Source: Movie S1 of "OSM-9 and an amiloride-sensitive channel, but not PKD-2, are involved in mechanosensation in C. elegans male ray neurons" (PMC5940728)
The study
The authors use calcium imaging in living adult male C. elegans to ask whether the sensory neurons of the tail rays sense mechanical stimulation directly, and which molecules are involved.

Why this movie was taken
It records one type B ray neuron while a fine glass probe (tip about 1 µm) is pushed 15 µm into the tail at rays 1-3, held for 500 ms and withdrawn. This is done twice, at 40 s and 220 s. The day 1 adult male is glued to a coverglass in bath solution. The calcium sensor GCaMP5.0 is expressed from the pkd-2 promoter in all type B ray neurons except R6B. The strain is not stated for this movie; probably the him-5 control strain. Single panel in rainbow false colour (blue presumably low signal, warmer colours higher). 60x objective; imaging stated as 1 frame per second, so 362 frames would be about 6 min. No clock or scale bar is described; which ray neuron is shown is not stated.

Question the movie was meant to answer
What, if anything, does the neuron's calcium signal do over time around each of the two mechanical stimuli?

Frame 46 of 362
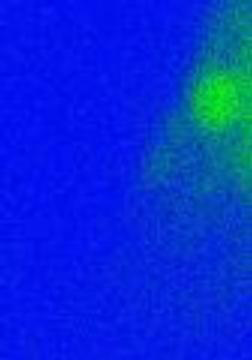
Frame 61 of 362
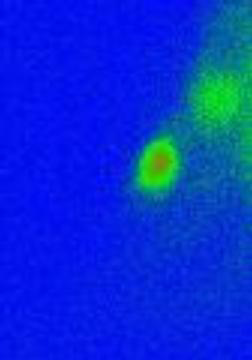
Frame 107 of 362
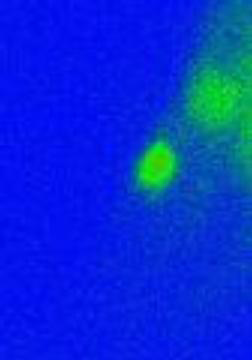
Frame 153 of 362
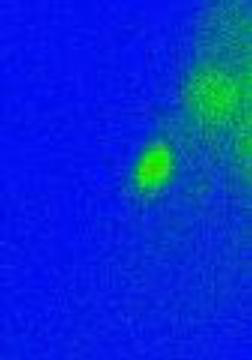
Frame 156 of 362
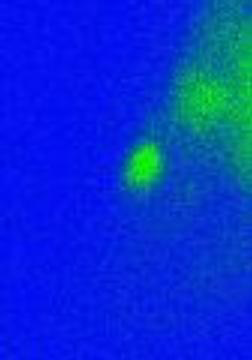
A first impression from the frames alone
A half-second push starts a calcium plateau of nearly two minutes that ends in a distinct fall, like a switched state. Seen: the soma is near-invisible at 46, strongly lit at 52-61, fades only slowly through 153, then falls much faster from about 156 and is faint by 192. A single exponential clearance does not give a slow decline followed by a faster one. Established: GCaMP5 releases calcium within about a second, and some C. elegans neurons show plateau potentials. Inference: the push may switch the cell into a self-sustaining state (slowly inactivating voltage-gated entry, store release or prolonged synaptic or peptide drive) that later switches off. During mating, such a state could act as a short memory of contact. Lingering strain could also have sustained the first plateau, but the second formed after nearly complete recoil.

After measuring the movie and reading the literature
Neuron's long calcium plateau ends as tail recoils
In one male worm's tail neuron, a half-second push started a calcium signal that stayed high for almost two minutes and began to fall at about the moment the pushed-aside tail sprang part of the way back, so that plateau may have been held by the lasting bend, although the plateau after a second push ended without such a recoil.

What cannot be settled comes first: this is one cell, two pushes, one frame per second. No test of cause (holding and releasing the tail, faster imaging, many tracked cells) can be run here, and the paper's plot of this cell, Fig. S1b, could not be opened.

The first reader saw a neuron that lights after a half-second push, stays lit for nearly two minutes, then fades distinctly faster. That is correct. The signal climbs about tenfold by frame 55, declines gently to 155, then drops with a time constant near 20 frames. A single exponential fails, and an exponential seen through a saturating indicator fits worse than a decay that switches rate. The switch is at frame 156 in the wide region and 161 in the core. The second push gives the same form, shorter and smaller: 2 of 2 responses.

The reader's meaning, a cell that holds and ends its own state, is less secure, because the tail was not still. The first push left it displaced by about 25 pixels. It crept to about 20 by frame 155, then jumped back almost 9 in one frame, about when calcium began to fall. Focus change is not the whole account: neighbouring tissue changes by 2-3%, and the soma fades to baseline while its position is stable, although the immediate drop in the wide region, about 13%, may be partly optical. A smaller recoil at 254 coincides with the end of the second rise. I infer, at slightly under even odds, that retained deformation prolonged the first plateau and partial release ended it.

The evidence against is real. The second plateau ends near 291-294 with no large recoil, so the match at plateau ends is 1 of 2. About 11 pixels remain after the first recoil with no drive, yet the second push gives drive at 3 to 8. Of eight backward tail steps only the two largest meet clear calcium downturns (p=0.003, cut-off chosen afterwards); across all eight the link is not significant (p=0.06-0.14). Some threshold, adaptation or intrinsic persistence is therefore needed. Group responses survive loss of unc-13, unc-31 and eat-4, arguing against synaptic or peptide maintenance.

The paper reports responses lasting minutes, plots averages and shows a flat single-cell plateau in R5A. Its text mentions neither break nor recoil. Searches found no report of plateau shut-off in ray neurons; PMC6401061 and PMC6692131 are the nearest mechanisms, in other cells.

Response duration in glued tails should be read beside tail position. The deciding test is to release a held tail on purpose and ask whether calcium falls.

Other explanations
1. Intrinsic self-sustaining state that ends by itself, recoil coincidental (about 30%). For: plateau 2 forms and ends at small displacement with no large recoil; rise takes about 10 frames after a 500 ms push; group responses persist in unc-13, unc-31 and eat-4, arguing against synaptic or peptide drive. Against: the recoil at 156.
2. The recoil actively resets a bistable cell (about 10%). For: same timing, and explains loss of drive with 11 px remaining. Against: no independent test; plateau 2 ends without one.
3. The neuron shuts off first and the tail relaxes because of it (about 5%). For: order unresolved at 1 Hz. Against: displacement at 44 precedes the calcium rise, so it was imposed; 148-155 is flat.
4. Optical, focus or position shift as the whole account (about 5%). For: after subtracting baseline the signal steps down at 156 by about 2% (5-px core), 8% (10 px) and 13% (16 px), so part of the step may be optical. Against: neighbouring tissue steps only 2-3%, and the soma then fades to baseline over about 40 frames at stable position.
5. Indicator saturation shaping one smooth clearance (about 5%). For: Hill model far better than a single exponential. Against: worse than a switch (700 against 535; core 795 against 638).

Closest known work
Nearest: PMC5940728 (source, opened): same cells and stimulus, minutes-long responses, blocked by amiloride, slower rise in osm-9. Left as new: only the within-cell break and its timing against tail recoil, in one cell.
PMC5307315 (passages opened): same group and method (500 ms push, GCaMP5, 1 Hz) in PHA/PHB; touch-evoked rises, nothing on recoil in the passages read.
PMC6401061 (passages opened): all-or-none EGL-19-dependent depolarisation in ASEL, and cites RMD bistability after a current step; different cells, and ASEL repolarises when the stimulus stops.
PMC6692131 (passages opened): touch receptor neuron currents follow skin deformation, adapt rapidly and respond at offset; geometry matters, but fast adaptation differs from sustained drive here.
PMC9802279 (passages opened): R2B activity in freely mating males; no isolated push.
PMC4689513 (listing only): brief stimulus, firing for seconds to minutes; not opened.

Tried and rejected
Single exponential clearance (rejected). Saturating-indicator clearance (worse than a switch). Display clipping at the top and repeated frames (absent). Pure focus or motion artefact (unlikely as the whole account; up to 13% of the step could be optical). Drive proportional to displacement (rejected: 11 px with no drive, 3 px with drive). Every tail step turns calcium down (not supported: 2 of 8 steps, p=0.06-0.14). The wide-ROI hinge at 152-153 comes before the recoil; the one-frame step at 156 probably biases it early (inference). A 2D registration attempt failed on a library argument; edge and soma tracking were used.

